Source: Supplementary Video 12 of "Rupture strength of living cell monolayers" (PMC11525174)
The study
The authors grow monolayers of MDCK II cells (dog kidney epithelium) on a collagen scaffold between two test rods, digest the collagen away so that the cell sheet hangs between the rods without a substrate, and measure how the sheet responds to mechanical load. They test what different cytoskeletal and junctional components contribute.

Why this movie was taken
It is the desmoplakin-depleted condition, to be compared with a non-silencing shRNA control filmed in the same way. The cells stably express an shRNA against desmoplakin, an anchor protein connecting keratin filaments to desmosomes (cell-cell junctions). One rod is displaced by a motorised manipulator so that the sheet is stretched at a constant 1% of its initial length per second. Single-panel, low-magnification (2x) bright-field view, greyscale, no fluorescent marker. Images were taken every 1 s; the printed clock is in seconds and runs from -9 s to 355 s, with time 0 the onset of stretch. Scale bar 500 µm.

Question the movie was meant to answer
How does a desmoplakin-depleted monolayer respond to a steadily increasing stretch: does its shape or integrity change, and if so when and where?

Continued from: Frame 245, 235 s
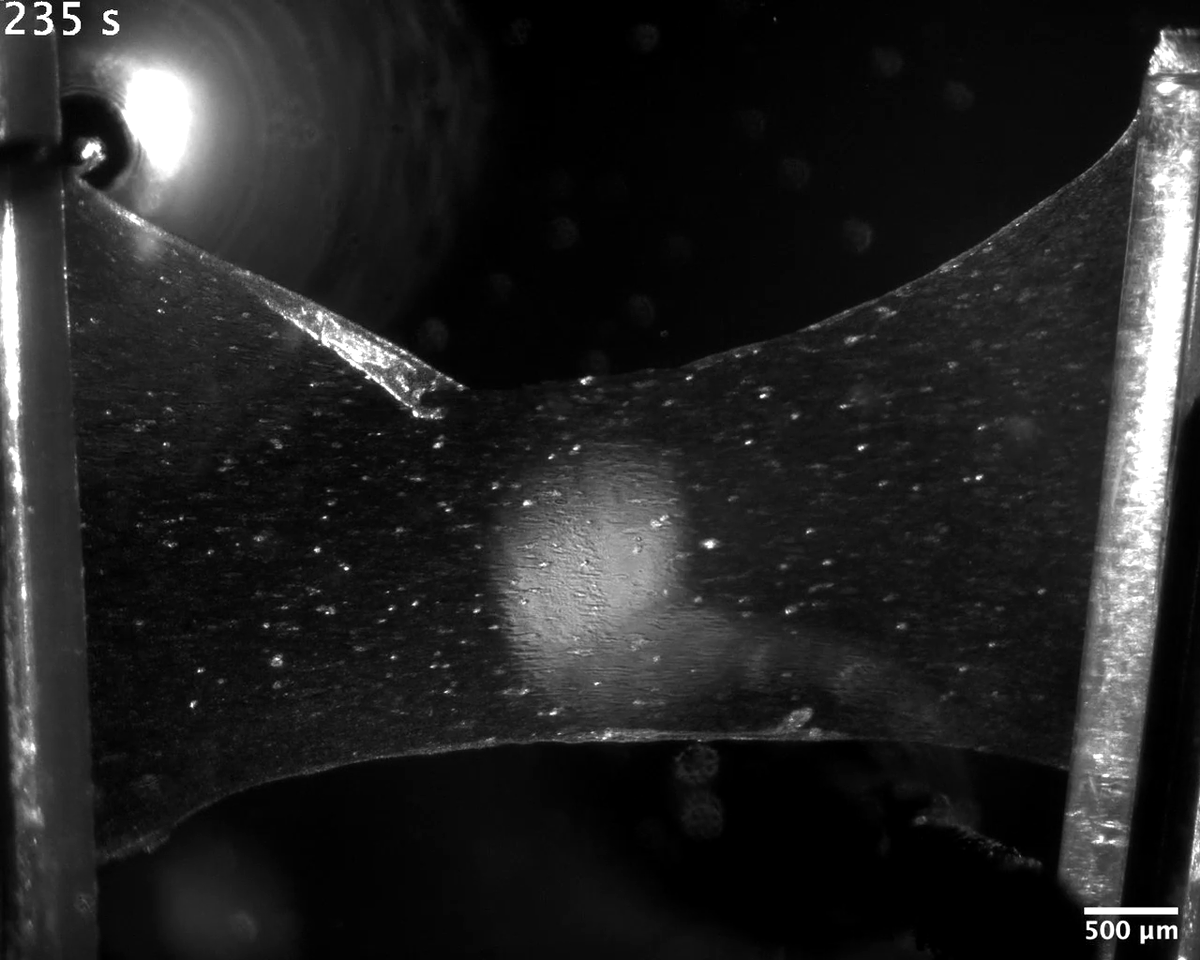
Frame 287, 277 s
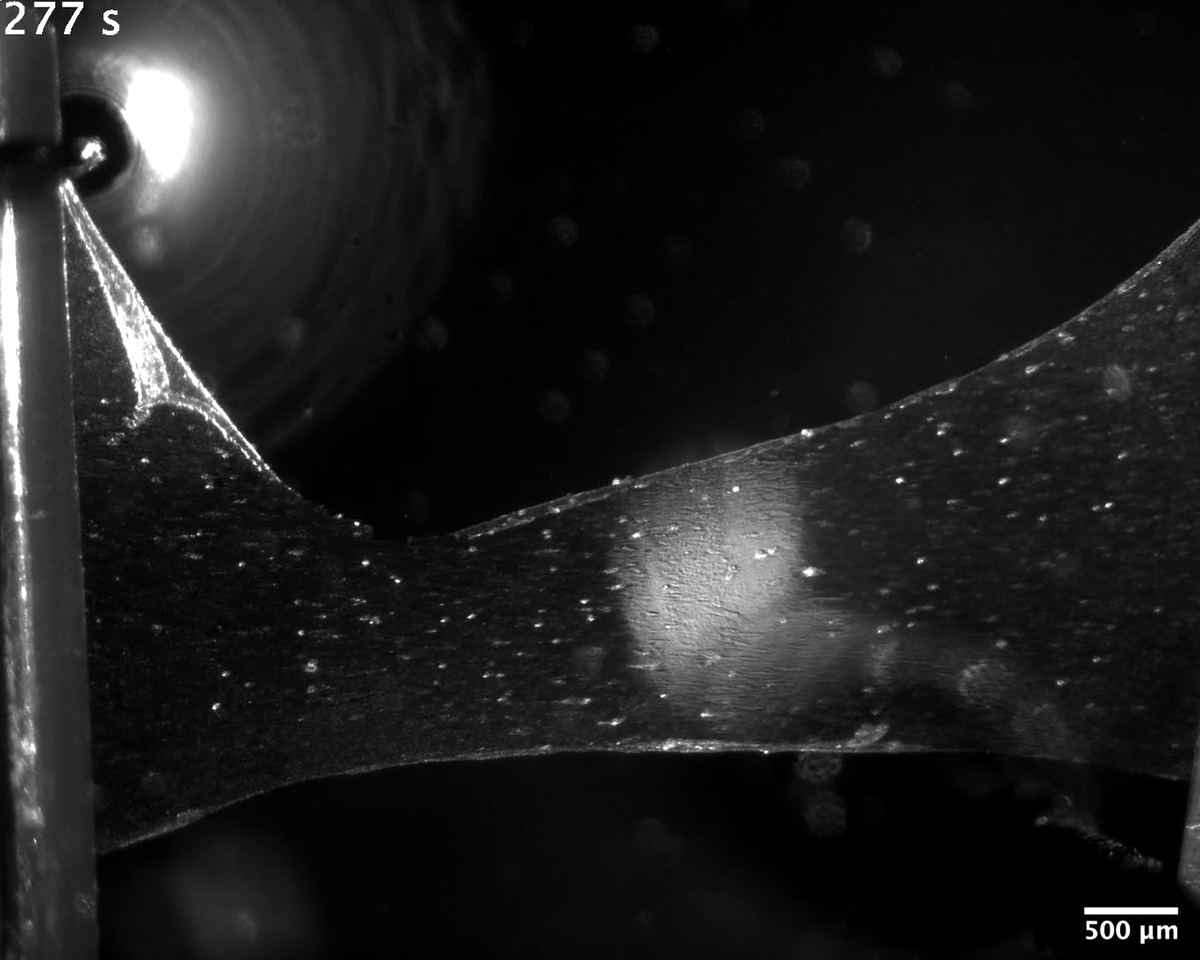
The depleted monolayer's failure is accelerating: as the ramp brings the gap to roughly 280% strain (about 5.45 to 6.1 mm), the upper tear cuts the waist from 1.9 to 1.2 mm. The notch deepens fairly steadily until about 256 s, then faster, especially from 263 to 270 s. Each lost row of cells probably leaves more load on fewer neighbours.

Both torn flanks shed tension. The bright roll's inner tip recoils about 1.6 mm toward the fixed rod, and a speck on the opposite flank's edge moves about twice as fast as the moving rod after 263 s.

Cells no longer share extension evenly. The speck at 62% of the gap travels about 80% as far as the rod, and cells near the moving rod at least match its displacement. That wide tissue has therefore stopped lengthening, while the narrowing region keeps stretching.

At the lower margin by the fixed rod the edge straightens again, but the fold formed earlier persists as a small tag carried about half a millimetre from the rod. It moves outward with the tissue, so the small slip there did not grow into a tear. Without the control, desmoplakin's contribution remains unproven.

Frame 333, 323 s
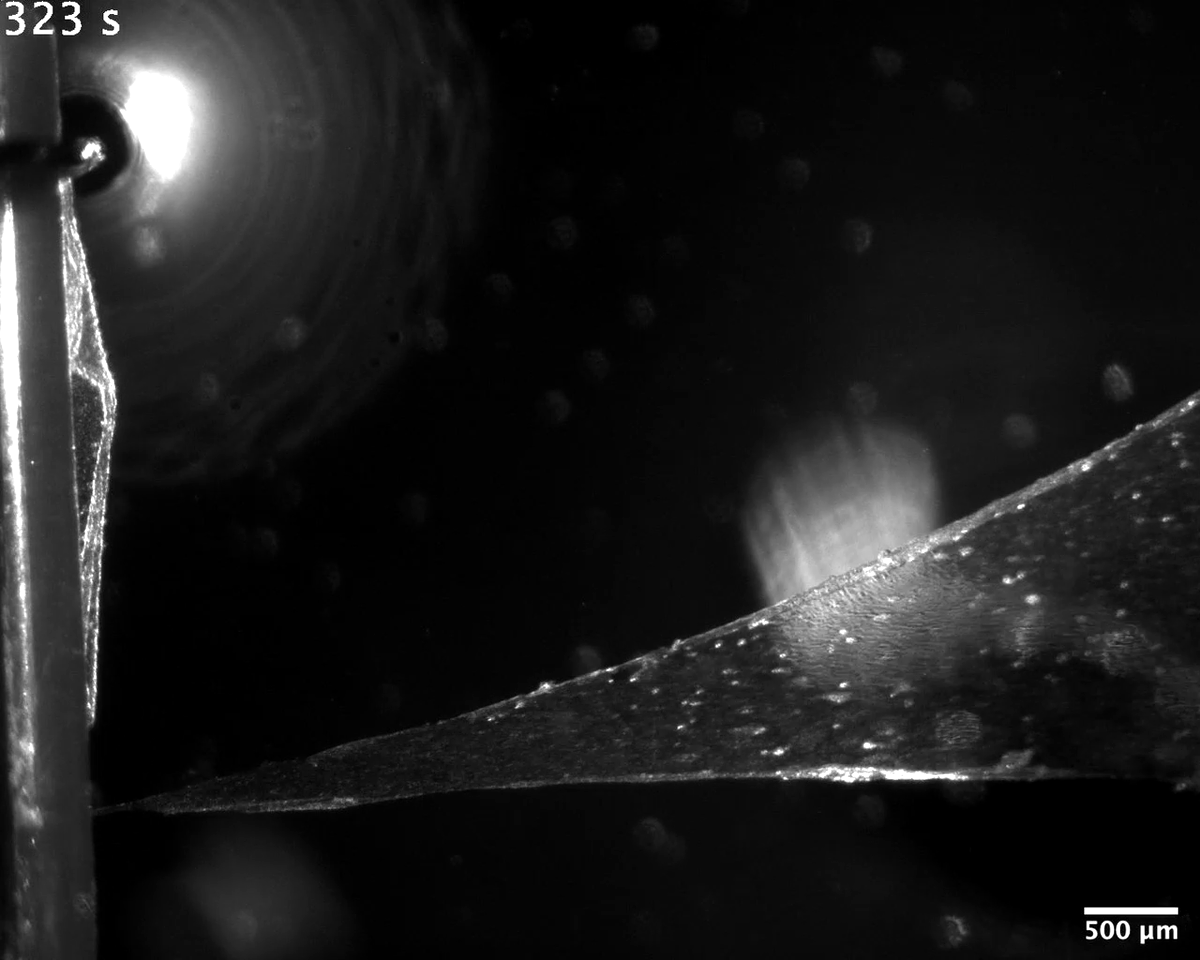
The depleted monolayer has all but failed: it now meets the fixed rod only at a tapering point, by a thin thread at most. By the clock, nominal strain is about 320%; the moving rod is out of view. The waist drops from 1.2 to about 0.75 mm by 285 s, creeps to roughly 0.7 mm by 308 s, narrows to about 0.55 mm by 315 s and 0.3 mm by 320 s. Almost all of what remains then gives way within one second, 320-321 s. The slow stretches probably mean that remaining cells briefly hold a redistributed load.

Both sides relax. A folded strip springs back against the fixed rod, showing that much of the break ran through tissue rather than along the rod. On the other side, cells move up to three times faster than the set rod speed in the first burst and about four times faster in the last. Even between bursts they slightly outpace the rod, so this tissue is shortening throughout. Finally specks crowd together and margins thicken, indicating elastic recoil.

The bright patch now extends beyond the tissue, confirming a reflection. Failure fits weakened keratin anchorage, but needs the control.

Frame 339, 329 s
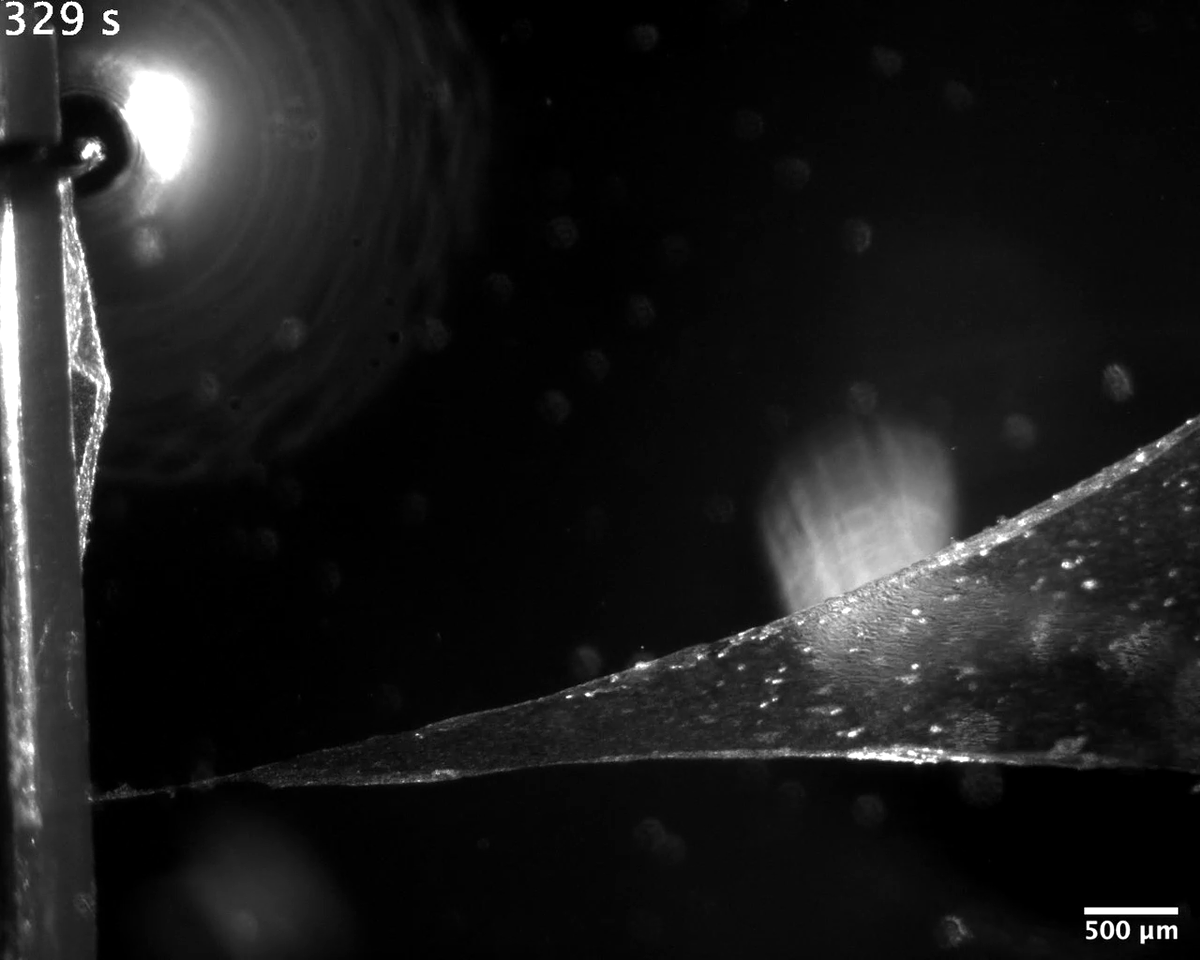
The depleted monolayer is now releasing its stored tension: the broad sheet on the moving-rod side recoils, leaving only a thin, beaded thread to the fixed rod. The tapered end draws out into this thread from about 325 s, and by 329 s it is roughly 0.8 mm long and still reaches the rod, with a small clump gathering at its base. It is probably a last strand of a few cells, partly drawn out from tissue still attached to the rod.

Tissue near the taper moves about 550 µm in 6 s, against about 300 µm farther toward the moving rod and roughly 100 µm set by the ramp. The sheet is therefore shortening rather than just being carried. Gradual retraction suggests viscous losses in the tissue and medium, and probably restraint from the thread. The upper margin thickens, probably by curling or folding, as free MDCK sheets do in other work.

On the fixed rod, the strip's free end withdraws about 0.8 mm along the rod and slows, leaving thin traces on the rod behind it. Cells on both sides thus remain joined and elastic despite weakened keratin anchorage.

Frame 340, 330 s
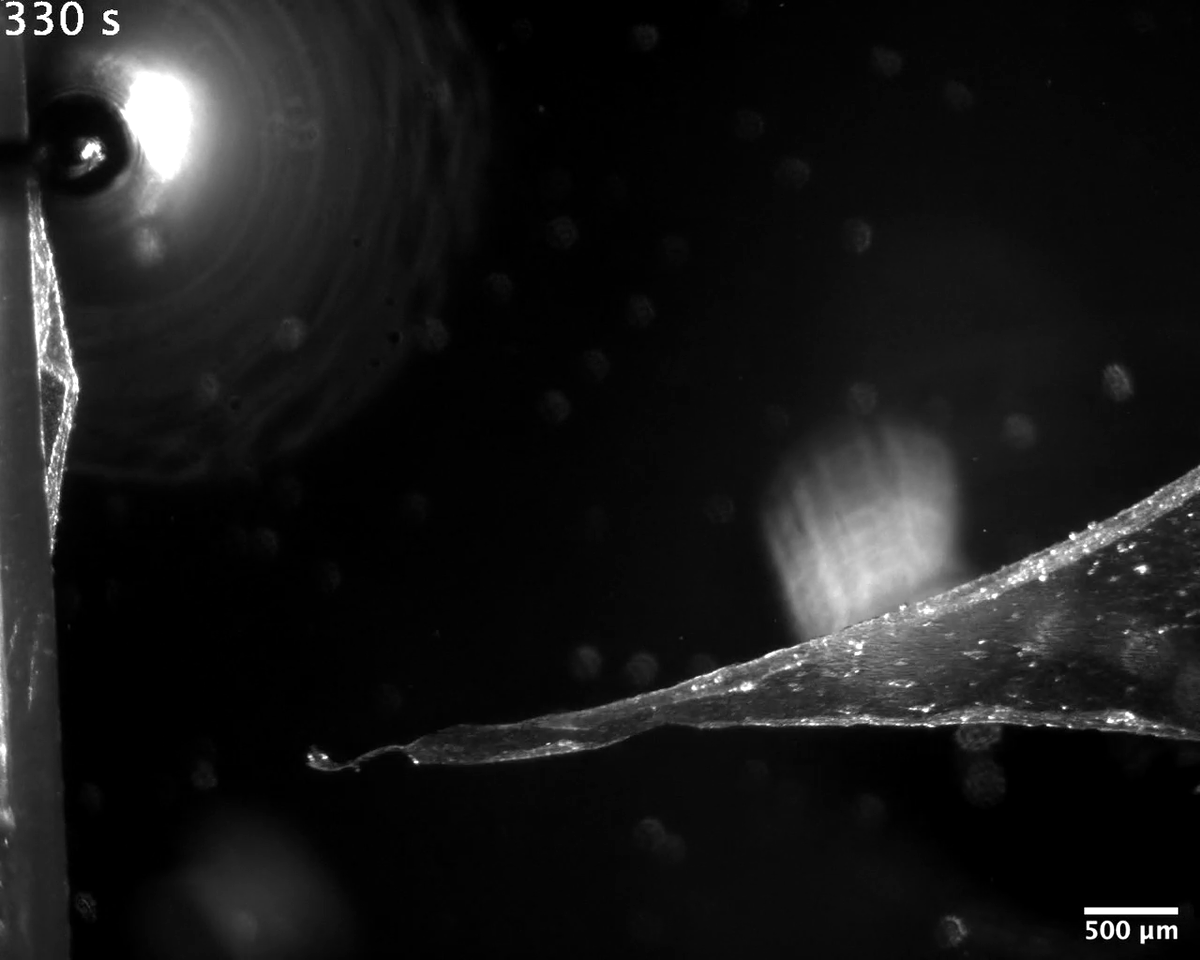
The monolayer is now completely severed: its last thread lets go at or very near the fixed rod and whips back, its tip travelling about 1.1 mm within one second. The thread shortens from about 0.9 to 0.5 mm and ends slack, wavy and hooked, so it had been stretched and under tension.

Tissue at the taper recoils about 0.7 mm, compared with roughly 90 µm per second before and only some 16 µm set by the ramp. The thread had therefore been holding back the sheet's recoil. The sheet narrows and its margins thicken into bright borders, probably by rolling.

In the same second the fixed rod, which had not moved measurably throughout the ramp, shifts about 170 µm away from the tissue and leaves the dark bead it had been touching. The pull of the tissue may have kept it pressed against that bead as a stop, or the rod may have moved for another reason and broken the thread itself. The jump therefore does not measure the final tension. What the recoil does show is that desmoplakin-depleted cells stayed joined and under some tension to the end, probably through remaining junctions and actomyosin. The strip on the fixed rod moves with it, still attached.

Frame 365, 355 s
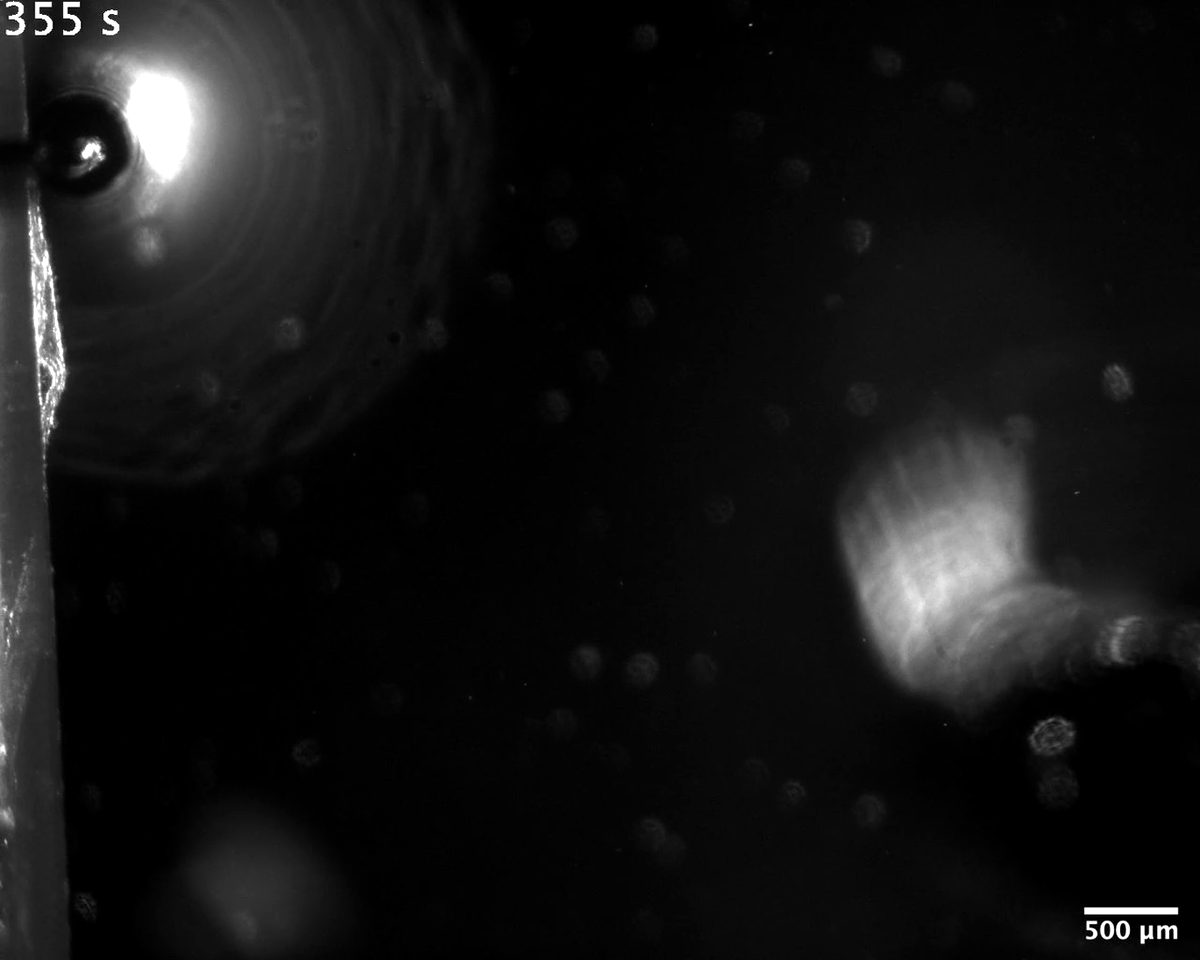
The monolayer has lost all tension and collapses toward the moving rod. Its free tip travels roughly 2.4 mm by 334 s, then more slowly, and has left the view by 343 s; the ramp moves only about 16 µm/s, so this is recoil. The flat sheet becomes a bright, kinked rope only a few hundred micrometres wide. Cells have therefore stayed joined during collapse, probably folding and curling as stored elastic tension and cortical contractility act against fluid drag. The tail also blurs as it leaves the focal plane.

The strip on the fixed rod withdraws about 0.5 mm more along the rod and flattens against it, mostly early and then slowly, fitting viscoelastic relaxation, perhaps with active contraction.

Overall, this desmoplakin-depleted sheet kept its shape to about 155% strain, failed first at a flawed margin, tore progressively from the opposite edge and separated near 330% nominal strain. Whether depletion lowered that limit requires the control.

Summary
The monolayer spans two rods without a substrate, so cell-cell junctions and the cytoskeleton transmit all the load. From other work, actin dominates at small strain, and keratin stiffens and holds tissues together at large strain (PMC13558057); desmoplakin anchors that keratin to the junctions. Here the depleted sheet stayed whole until its gap had grown by about 155%. Specks in mid-sheet spread evenly and the waist stayed near 2.7-2.8 mm, so the cells probably flattened. Some tissue fed out from the fixed rod, so mid-sheet cells stretched less than the gap: about 2.3-fold at 167 s, when the gap had grown about 2.7-fold.

At 151-152 s the strand below a pre-existing flaw parted. From about 160 s the opposite free edge was nicked. From 181 s this tear advanced in bursts and pauses, probably as load passed to neighbouring cells. By 277 s the waist was 1.2 mm, and the wide tissue near the moving rod had stopped lengthening. At 320-321 s the last narrow neck gave way, leaving a thread to the fixed rod. It released at 330 s, and the sheet recoiled and folded into a rope, still cohesive.

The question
The movie largely answers it. The sheet more than doubled its gap with little change in waist, as the frames at -9 and 99 s show. Failure began at the free margins: first the flawed lower edge (151-152 s), then the upper edge (nick by 167-168 s), whose tear severed nearly all of the sheet by 321 s at about 320% nominal strain. The 277 s frame shows the narrowed sheet, and 329-330 s the final separation.

The non-silencing control, filmed the same way, kept smooth free edges and a continuous sheet until about 377 s. A hole then opened inside the sheet near the moving rod and widened within seconds. The depleted sheet thus failed much earlier, from a margin and gradually. This fits a role for desmoplakin, but it compares one movie of each. The flaw may have set the first break, and the wild-type movie also shows slow peeling from its upper edge, though only at far larger nominal strain. Force traces and repeats are needed, and at this magnification ruptured junctions cannot be distinguished from ruptured cells.

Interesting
1. Mid-sheet area grew about 2.3-fold by 167 s, because specks separated along the stretch but did not close up across it. Cells may thin and unfold spare membrane, although the rods also limit narrowing. I am confident of the area gain but not its source. Confocal cell height and membrane-tension reporters could test this.

2. The tear paused repeatedly and its notch blunted while the retracting flank folded into a roll. Marginal cells may share load and dissipate energy, slowing the crack. The pauses are clear, the mechanism a guess. The moving rod's swivel also stretched the upper margin more (about 170% against 155% at 167 s), which may help explain where the tear grew, although the control rod swivels too and its margin held. Imaging E-cadherin, keratin and myosin at the tip, with calibrated notches and varied stretch rates, would test it.

3. The fixed rod jumped about 170 µm when the thread released, yet did not shift measurably before. A rod bent progressively by the tissue should have moved as load rose and fell. It touched a bead until the thread parted and not afterwards, so a stop is likely, though rod movement that itself broke the thread remains possible. The jump is not evidence of high final tension; the thread's recoil still shows some tension. Force recording and a calibrated, tissue-free rod would decide.

